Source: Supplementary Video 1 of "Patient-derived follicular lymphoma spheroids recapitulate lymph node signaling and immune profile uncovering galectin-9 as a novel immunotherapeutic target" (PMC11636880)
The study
The authors culture thawed follicular lymphoma samples from patients' lymph nodes or blood, containing malignant B cells and the same patient's T cells, together with monocytes from healthy donors. They characterise the cultures and use them to test drugs and immunotherapies.

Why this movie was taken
It is part of the basic description of how the cultures behave after seeding. Cells go as a suspension into ultra-low attachment 96-well plates, 50,000 lymphoma-sample cells and 12,500 monocytes per well in 200 µL. The standard medium is enriched and contains CD40L, IL-21, IL-4 and IL-15; that this well has the full mixture is presumed, not stated. The movie appears to be transmitted-light (brightfield) greyscale, a single panel inside a black border, with no colour marker, so cell types cannot be told apart. The text cites it for the first 12 h of culture, but its exact time span, frame interval, patient, magnification and scale are not given, and no clock or scale bar is visible in the first and last frames.

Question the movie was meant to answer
How does the arrangement of the cells in the well change, if at all, over the early period of culture?

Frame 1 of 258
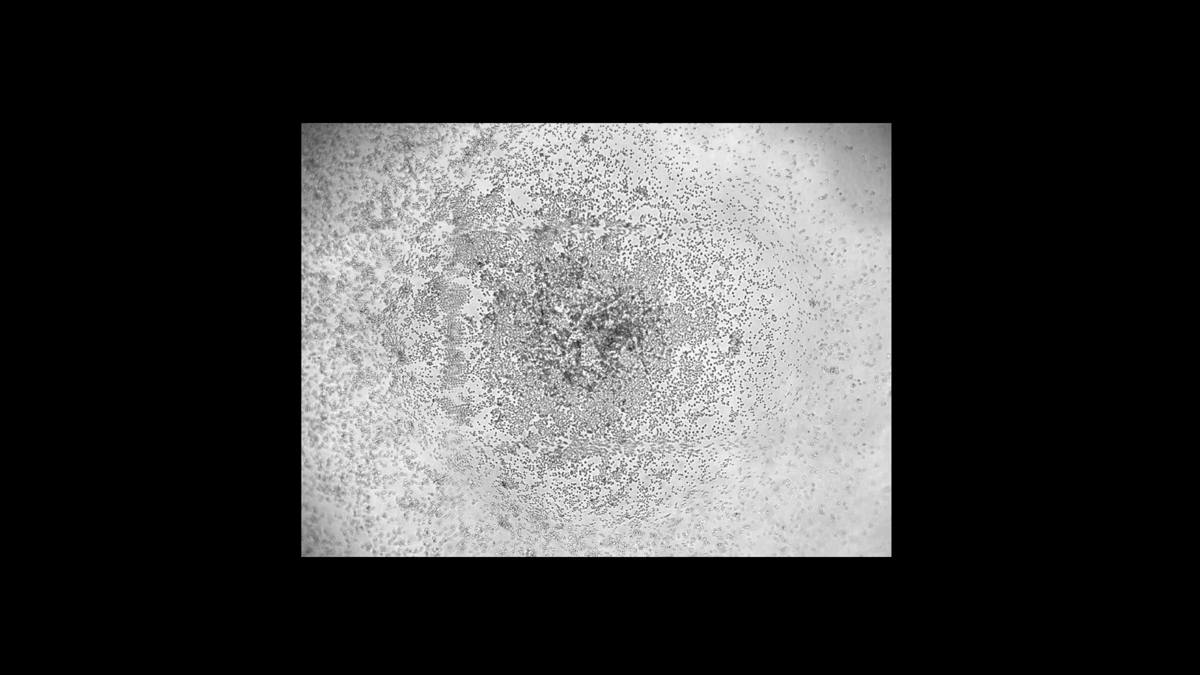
The lymphoma cells, the patient's own T cells and the donor monocytes have settled onto the well floor but have not yet organised: most are still separate, round bodies. In the lymph node, follicular lymphoma B cells depend on such neighbours. Follicular helper T cells express CD40L, IL-4 and IL-21 there (PMC5762384), while monocyte-derived cells offer adhesion and survival signals. The culture presumably replaces part of this help with soluble factors, CD40L, IL-21 and IL-4 acting on B cells and IL-15 supporting T cells and perhaps B cells too. Because the ultra-low attachment surface denies cells a grip, they can hold on mainly to one another, probably through integrins such as LFA-1 binding ICAM-1, which rises on mouse lymphoma B cells made to express CD40L (PMC8423656). The movie tests whether these contacts reorganise the population.

At present cells lie thickest in the middle, where they overlap in dark, ragged patches. They thin out to a single-cell scatter with bare gaps toward one side, but stay crowded, though out of focus, toward the other. A concave floor would explain the blurred periphery and some of the central crowding by settling and rolling. The lopsided spread probably also reflects uneven seeding, so active gathering need not be invoked. The central patches have no smooth boundary, so piling and early adhesion cannot be separated yet. Brightfield does not tell B cells, T cells and monocytes apart.

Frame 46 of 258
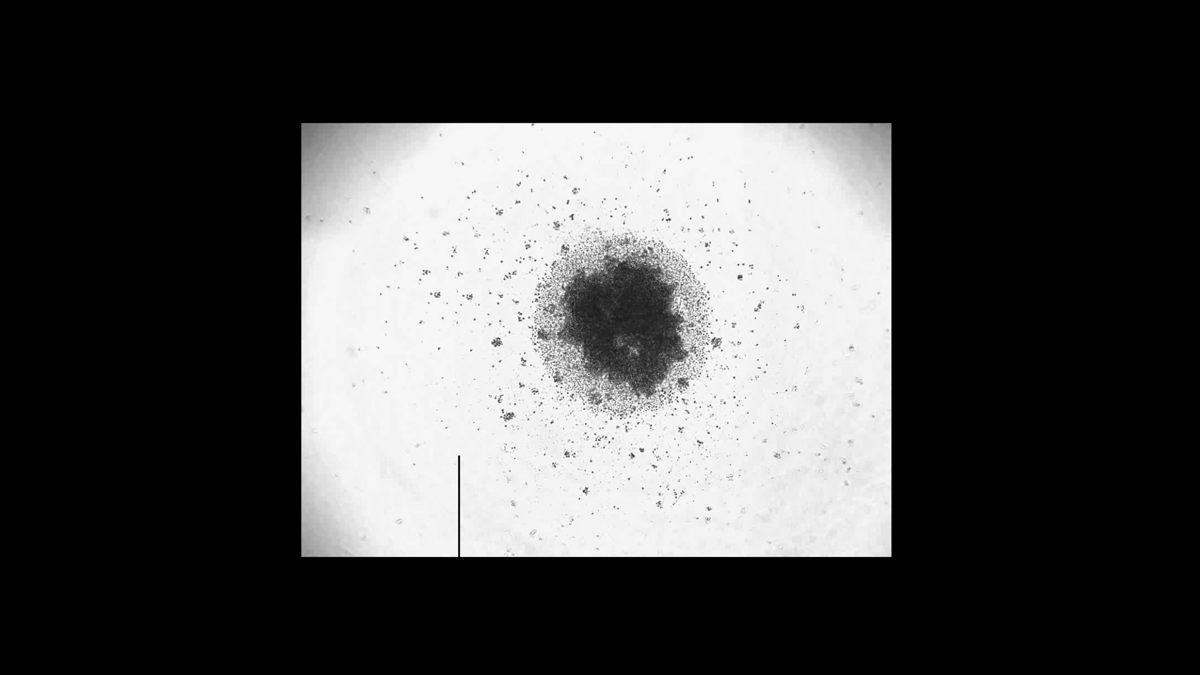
The scattered cells have gathered into one central mass, emptying most of the surrounding floor. The movie held one still image until now and jumps to this one, so it shows the outcome of gathering but not its path or speed. Redistribution explains the outcome better than growth, because the periphery cleared as the centre filled and division would be too slow if, as the study's 12 h suggests, only hours have passed.

Two processes probably act together. The nearly circular outer rim, where cells still lie as distinguishable bodies, fits rolling down a concave floor that offers no grip. Slope alone would not readily produce the dense, lobed core with its small thin gap, or the compact clumps stranded outside. Those suggest that cells stick on contact and that small clusters may merge into larger ones, plausibly through LFA-1–ICAM-1 binding, though neither a merger nor a molecule is visible here. Crawling lymphocytes or monocytes could also help.

The core is dark because stacked cells block and scatter light, so darkness does not indicate death. Its ragged edge suggests a gathered but not yet compacted mass, and how firmly its cells hold together cannot be judged from a single still.

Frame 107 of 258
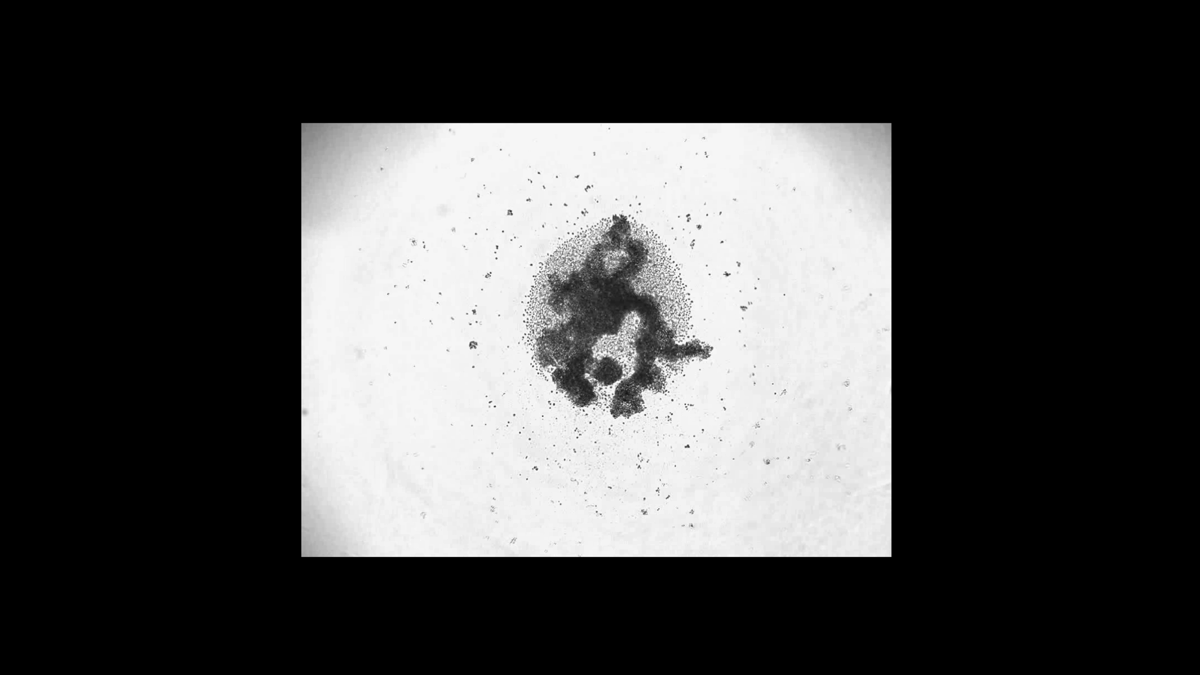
The cells are now cohering into tissue-like strands: the broad central pile has given way to a branched, dense network with thick arms, two large gaps and a compact, nearly separate round cluster. The dense tissue covers about the same area as before, within 10%, so existing material has been rearranged rather than much added. Gravity alone would keep the cells in a rounded heap, so this shape strengthens the case for cell–cell adhesion. Probably, motile lymphocytes or monocytes pull on their neighbours, and tension draws a weakly joined mass into cords while holes widen where contacts fail. The opening itself is not shown, because one still replaces another.

One arm projects beyond the loose rim, against simple downhill rolling. Many clumps on the outer floor keep their places relative to one another, which confirms that this is the same well and argues against medium flow sweeping the whole floor, though a local disturbance of the centre remains possible.

Individual cells still carpet the gaps and rim, so cohesion is uneven: they may be less adhesive, less activated or dying, and brightfield cannot say which. Roughly half the cell-covered area outside has gone, consistent with continued recruitment.

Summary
Lymphoma B cells, autologous T cells and donor monocytes denied a surface to grip can hold on mainly to one another, and here they end as a compact spheroid-like mass. The movie is a sequence of five held still images, beginning at frames 1, 46, 107, 167 and 227, with black frames at the end, so it shows stages and not continuous motion. At frame 1 the cells were settled, mostly separate and thickest centrally. By frame 46 they had gathered into a dense, lobed core with a nearly circular rim of loose cells. At frame 107 the core was a branched network with gaps, arms and a round cluster. By frame 167 the gaps had closed and the arms had shortened to knobs on a solid block. By frame 227 the mass was smooth, rounded and darker, with one small bulge, and its dense area was about 46% smaller than at frame 46. Rolling on a concave floor probably brought cells together; adhesion, motility and tension probably reshaped and compacted them, with LFA-1–ICAM-1 a plausible link that this movie cannot show. Frame numbers cannot be turned into hours, because each still is simply held and no clock is shown.

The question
The arrangement changes strongly: a dispersed suspension gathers into one central mass, passes through an irregular, branched stage and compacts into a single rounded aggregate. The falling area with deepening darkness fits cells packing into a thicker mass better than simple loss of cells, though death cannot be excluded. Outlying clumps that stay in the same arrangement show that the last four stills are the same well; the first is presumed to be. This answers the question about the order and final form, but not the timing. Similar mantle cell lymphoma cultures form spheroids within 24 h (PMC10244172), and a follicular lymphoma-type cell line first aggregates, then compacts (PMC8036410). The movie cannot separate settling from active aggregation, or show which cells adhere and whether the added factors or monocytes are needed. It shows one well, without a comparison condition.

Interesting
1. Compaction is not a steady shrinkage. The dense tissue reaches farther at frame 107 than at frame 46, with similar area, before contracting by frames 167 and 227. The network may be a stage in which adhesion and tension open a loose pile before pulling it together, or a local disturbance that later recovered. Confidence is high for the sequence of shapes and low for mechanism. Continuous imaging with clump tracking, plus myosin or Arp2/3 inhibition, could test this.

2. Many cells remain loose beside dense tissue, and some still do at frame 227. Core and rim together lose about 58% of their area after frame 107, so some rim cells probably joined late. The remainder may be less adhesive, less activated or dying. Confidence is high for the pattern, low for identity. CD19, CD3, CD14 and viability dyes, plus LFA-1 blockade, would help.

3. The loose rim goes from nearly circular to ovoid at frame 107 without changing the area it encloses, and is nearly circular again at frame 167. Rim cells may be weakly coupled to the network, deforming with its arms. Because outlying clumps keep their arrangement, flow across the whole floor is unlikely, but a local disturbance is not excluded. Confidence is low. Replicate wells, fixed beads as position markers and inert cell-sized particles would distinguish these.

